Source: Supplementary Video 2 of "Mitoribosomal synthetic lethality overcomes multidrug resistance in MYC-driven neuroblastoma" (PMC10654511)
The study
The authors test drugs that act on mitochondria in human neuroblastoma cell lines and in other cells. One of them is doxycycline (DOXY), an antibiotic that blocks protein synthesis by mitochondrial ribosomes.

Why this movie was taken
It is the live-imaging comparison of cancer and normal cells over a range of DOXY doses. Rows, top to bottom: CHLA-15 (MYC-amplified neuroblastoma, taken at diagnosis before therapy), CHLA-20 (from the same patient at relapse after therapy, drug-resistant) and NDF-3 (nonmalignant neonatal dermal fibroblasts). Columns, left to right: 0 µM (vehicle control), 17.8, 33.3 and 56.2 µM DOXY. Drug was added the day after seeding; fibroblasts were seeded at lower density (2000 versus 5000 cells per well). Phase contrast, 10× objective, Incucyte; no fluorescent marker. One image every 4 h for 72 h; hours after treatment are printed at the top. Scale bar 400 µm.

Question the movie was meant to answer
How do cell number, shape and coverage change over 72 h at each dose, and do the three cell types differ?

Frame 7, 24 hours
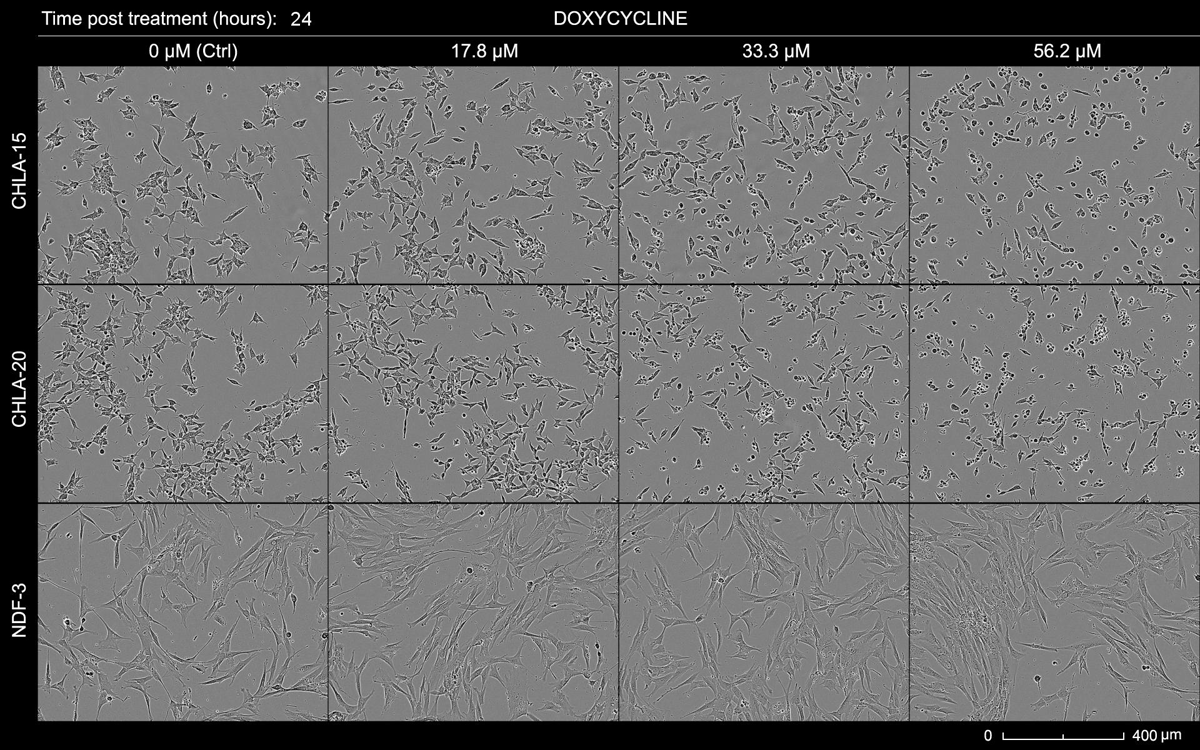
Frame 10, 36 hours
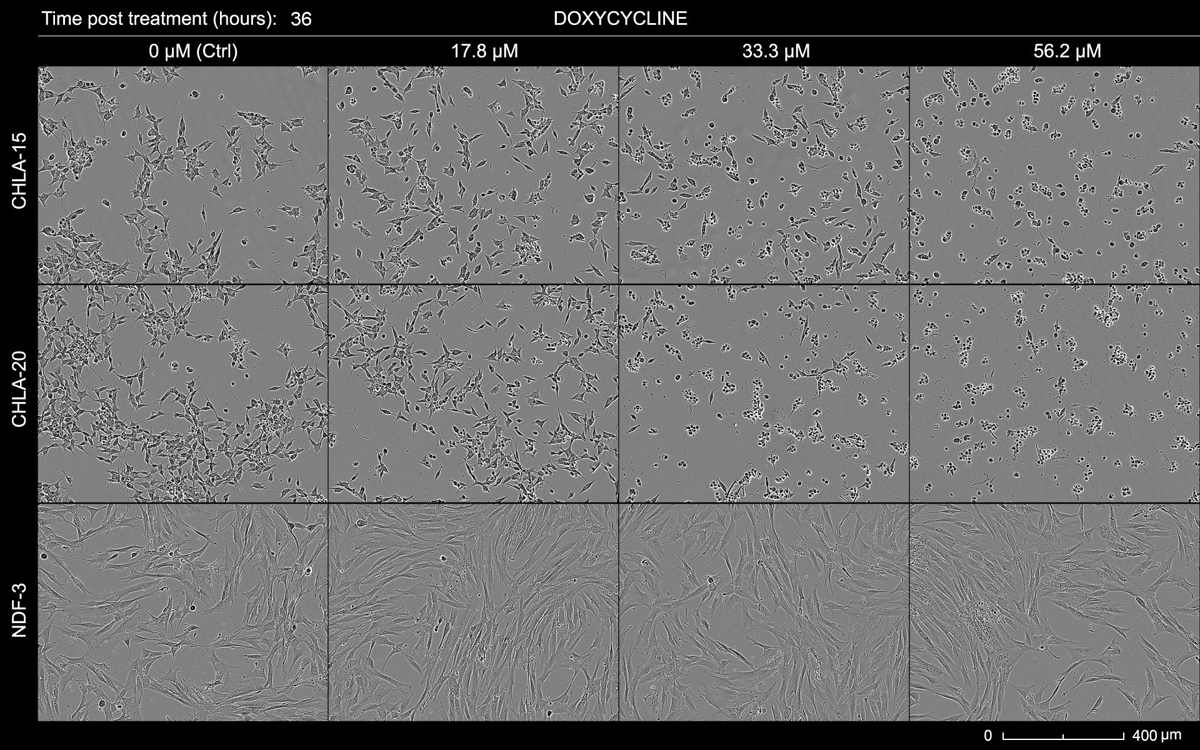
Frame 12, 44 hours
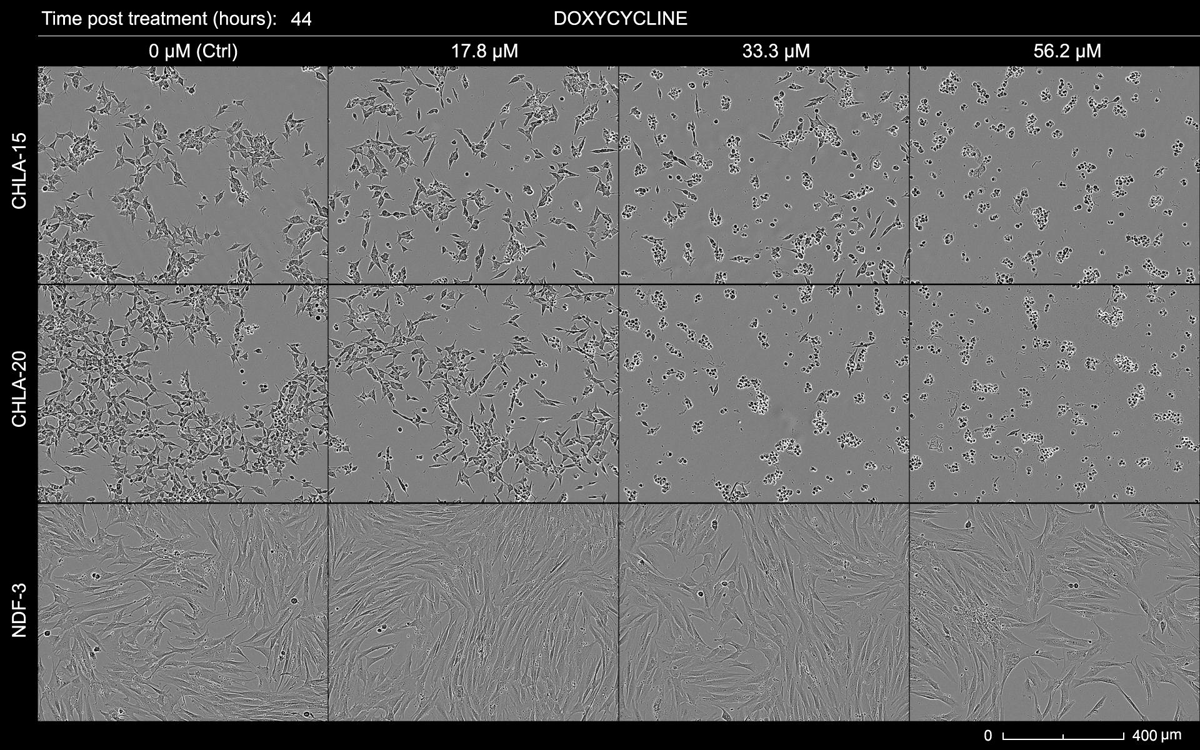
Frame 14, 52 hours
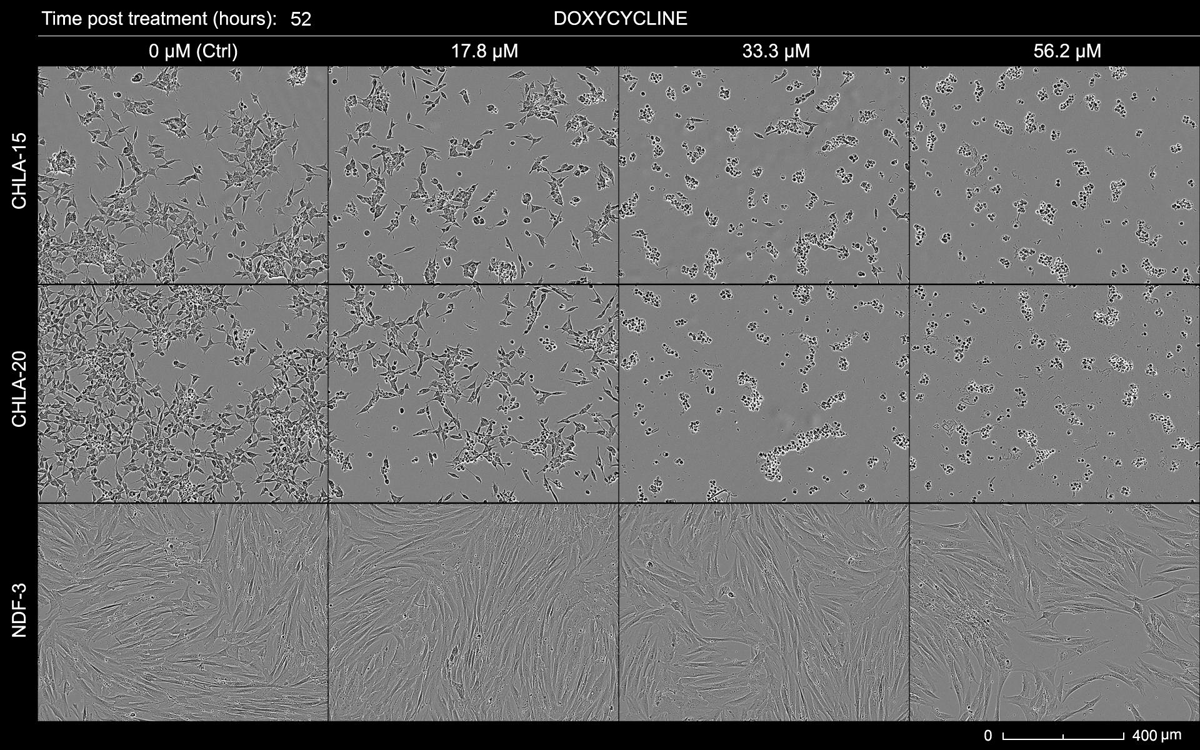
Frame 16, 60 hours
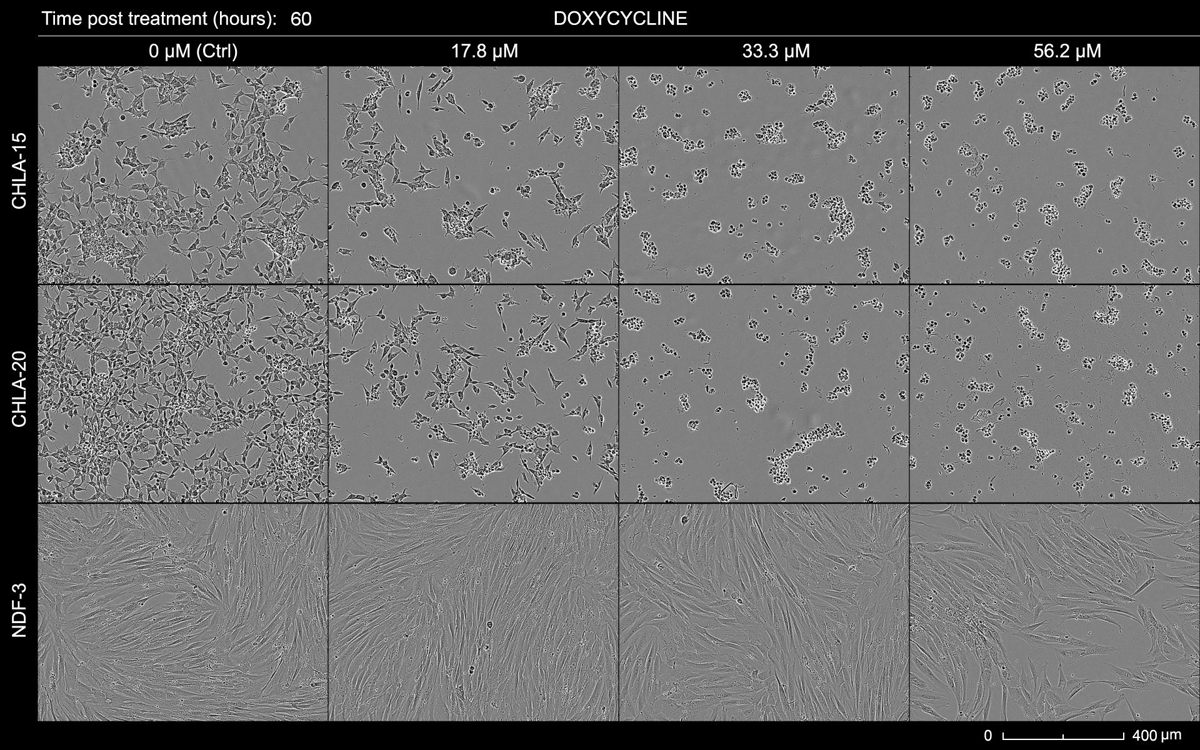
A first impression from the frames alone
Collapse comes sooner at higher dose, and a less than twofold dose step separates lasting arrest from collapse. Seen: neuroblastoma cells at 56.2 µM retract and round up before those at 33.3 µM in each line. At 17.8 µM most cells are still spread at 72 h, with no population growth. Known: mitochondrial ribosome inhibition depletes respiratory subunits slowly and is reported as nearly maximal at about 19.5 µM in another cell type. Inference: if that saturation holds here, depletion alone should not get faster above 17.8 µM. A second action at high dose, such as metal chelation, collagenase/MMP inhibition weakening adhesion, or integrated stress signalling, may set when cells collapse. Alternatively, translation may still be only partly blocked at 17.8 µM in these cells.

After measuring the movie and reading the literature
Higher doxycycline dose makes neuroblastoma cells collapse sooner
In one filmed well per condition, two neuroblastoma lines lost half of their spread area about 4 to 10 hours earlier at 56 than at 33 µM doxycycline and declined slowly rather than stay arrested at 18 µM; in the paper's blots this order does not match 24-hour loss of the mitochondrially made protein MT-CO1, but the cause is untested.

The tests that would settle the mechanism (nascent mitochondrial translation by dose, rho0 cells, rescue) do not exist in the movies or in the parts of the paper opened, so what follows on cause is inference.

At high doxycycline both neuroblastoma lines spread, then pull in, round and clump. In 2 of 2 lines, one well per condition, half of the coverage loss came sooner at 56.2 than at 33.3 µM: by 8.3 h (3.5-12.1) in CHLA-15 and 5.7 h (2.8-8.8) in CHLA-20, within-field error only; a shared floor gives roughly 9-10 and 4-5 h. In CHLA-20 the end of collapse is not reliably earlier, and a sparse count of spread bodies shows only a 2 h gap at half-loss. The paper's replicated growth curves agree in direction.

The claim of lasting arrest at 17.8 µM is overstated. Coverage peaks at 24-28 h, then falls in both lines, and clumps form; 18.75 µM leaves about 38% of CHLA-15 dead against 15% in control. On the other side, many cells are still spread, and Fig. 2c is flat for CHLA-15. The doses look like a steep continuum. Mdivi-1 shows the same dose-timing, so the movie alone says nothing about mechanism.

The paper's blots say more. If loss of mitochondrially made protein set the clock, MT-CO1 should fall most where cells collapse first. It is near half at 12.5 and 25 µM and not significantly reduced at 50 µM, though scatter is wide. OMA1 loss, OPA1 cleavage, eIF2alpha phosphorylation and CHOP rise with dose, within hours at 50 µM. Chloramphenicol lowers MT-CO1 to about 0.35 at every dose in CHLA-15 without OPA1 cleavage, and viability levels off near 35-40% whereas tetracyclines take it to zero. The authors attribute the missing OMA1 response to the subunit blocked; the MT-CO1 trend is not discussed in the passages read.

Against a second action: non-dividing cells dilute MT-CO1 less; 19.5 µM blocked synthesis only by about half in A549 and spared rho0 cells; fibroblasts show the same OPA1 cleavage and live; the authors found no association between ISR extent and death across lines. Chelation and adhesion are weak.

Verdict: the movie result is ordinary and plotted in the paper. What remains is an unremarked mismatch between MT-CO1 and speed of death.

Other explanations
1. Graded on-target block of mitochondrial translation (about 35%; can be upstream of the stress response). For: A549 at 19.5 µM showed only about 50% inhibition of MTCO2/3 synthesis, and A549 rho0 cells were unaffected at that dose; doxycycline was a weaker inhibitor than tigecycline at 5 µM in Jurkat. Against: the A549 authors cite dose-response work calling 10 µg/ml maximal; MT-CO1 does not fall further with dose; chloramphenicol with equal or greater loss plateaus. Nascent translation test missing.
2. Metal chelation (about 10%). Against: classical tetracyclines bind zinc only at millimolar IC50; HeLa at 60 µg/ml kept viability. Iron chelation untested.
3. MMP/adhesion effect (about 5%). Against: the NDF-3 wells stay covered and spread at 56.2 µM; SYTOX and cleaved caspase-3 show death; mdivi-1 gives the same morphology. Note that NDF-3 coverage gains little at 56.2 µM (0.51 to 0.58, against 0.31 to 0.83 in vehicle): growth is limited.
4. Generic dose-time pharmacology: fully adequate for the movie alone, since mdivi-1 does the same.
5. Density or field artefact (under 5% for the start and half-times). Starting coverage is similar (0.427/0.403; 0.420/0.417); but one well each.

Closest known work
NEAREST: PMC10654511 (source, opened): same cells, doses and dose order, graded death and stress. Left over as new: only the half-times, the slow decline at 17.8 µM as a coverage measurement, and the unremarked mismatch between 24-h MT-CO1 and speed of collapse, which rests on its own plotted data.
PMC7063048 (passages opened): A549, A549 rho0, fibroblasts at 19.5 µM; MTCO2/3 synthesis down about 50% (fibroblasts about 30%), no apoptosis from doxycycline alone, rho0 unaffected. Same: slowing without collapse at low dose. Differs: one dose, nothing at 33-56 µM.
PMC12045974 (passages opened): Jurkat; doxycycline weaker than tigecycline at 5 µM; no profound effect on cytosolic translation at 10 µM. Differs: T cells, lower doses.
PMC12803162 (preprint, passages opened): doxycycline via mitoribosome and ISR; weak zinc chelation. Differs: neuroprotection.
PMC8238934 (passages opened): HeLa at 60 µg/ml, early mitochondrial response, no death. Differs: no dose series, resistant cell.
PMC11213857, PMC3669316: abstracts only.

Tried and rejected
Elongated-body fraction and spread-body counts were too sparse or noisy to time collapse, and the latter partly disagrees in CHLA-20 (numbers in details). Bright fraction over coverage does not separate clumps from dense healthy cells: it also rises in vehicle CHLA-20. 'Lasting arrest' at 17.8 µM rejected on coverage and by eye. Repeated-frame artefact: only frame 20, excluded. Searches for iron rescue of doxycycline toxicity, high-dose rho0 tests and OMA1 comparison with chloramphenicol found no direct precedent; title/abstract index, so weak evidence of absence.

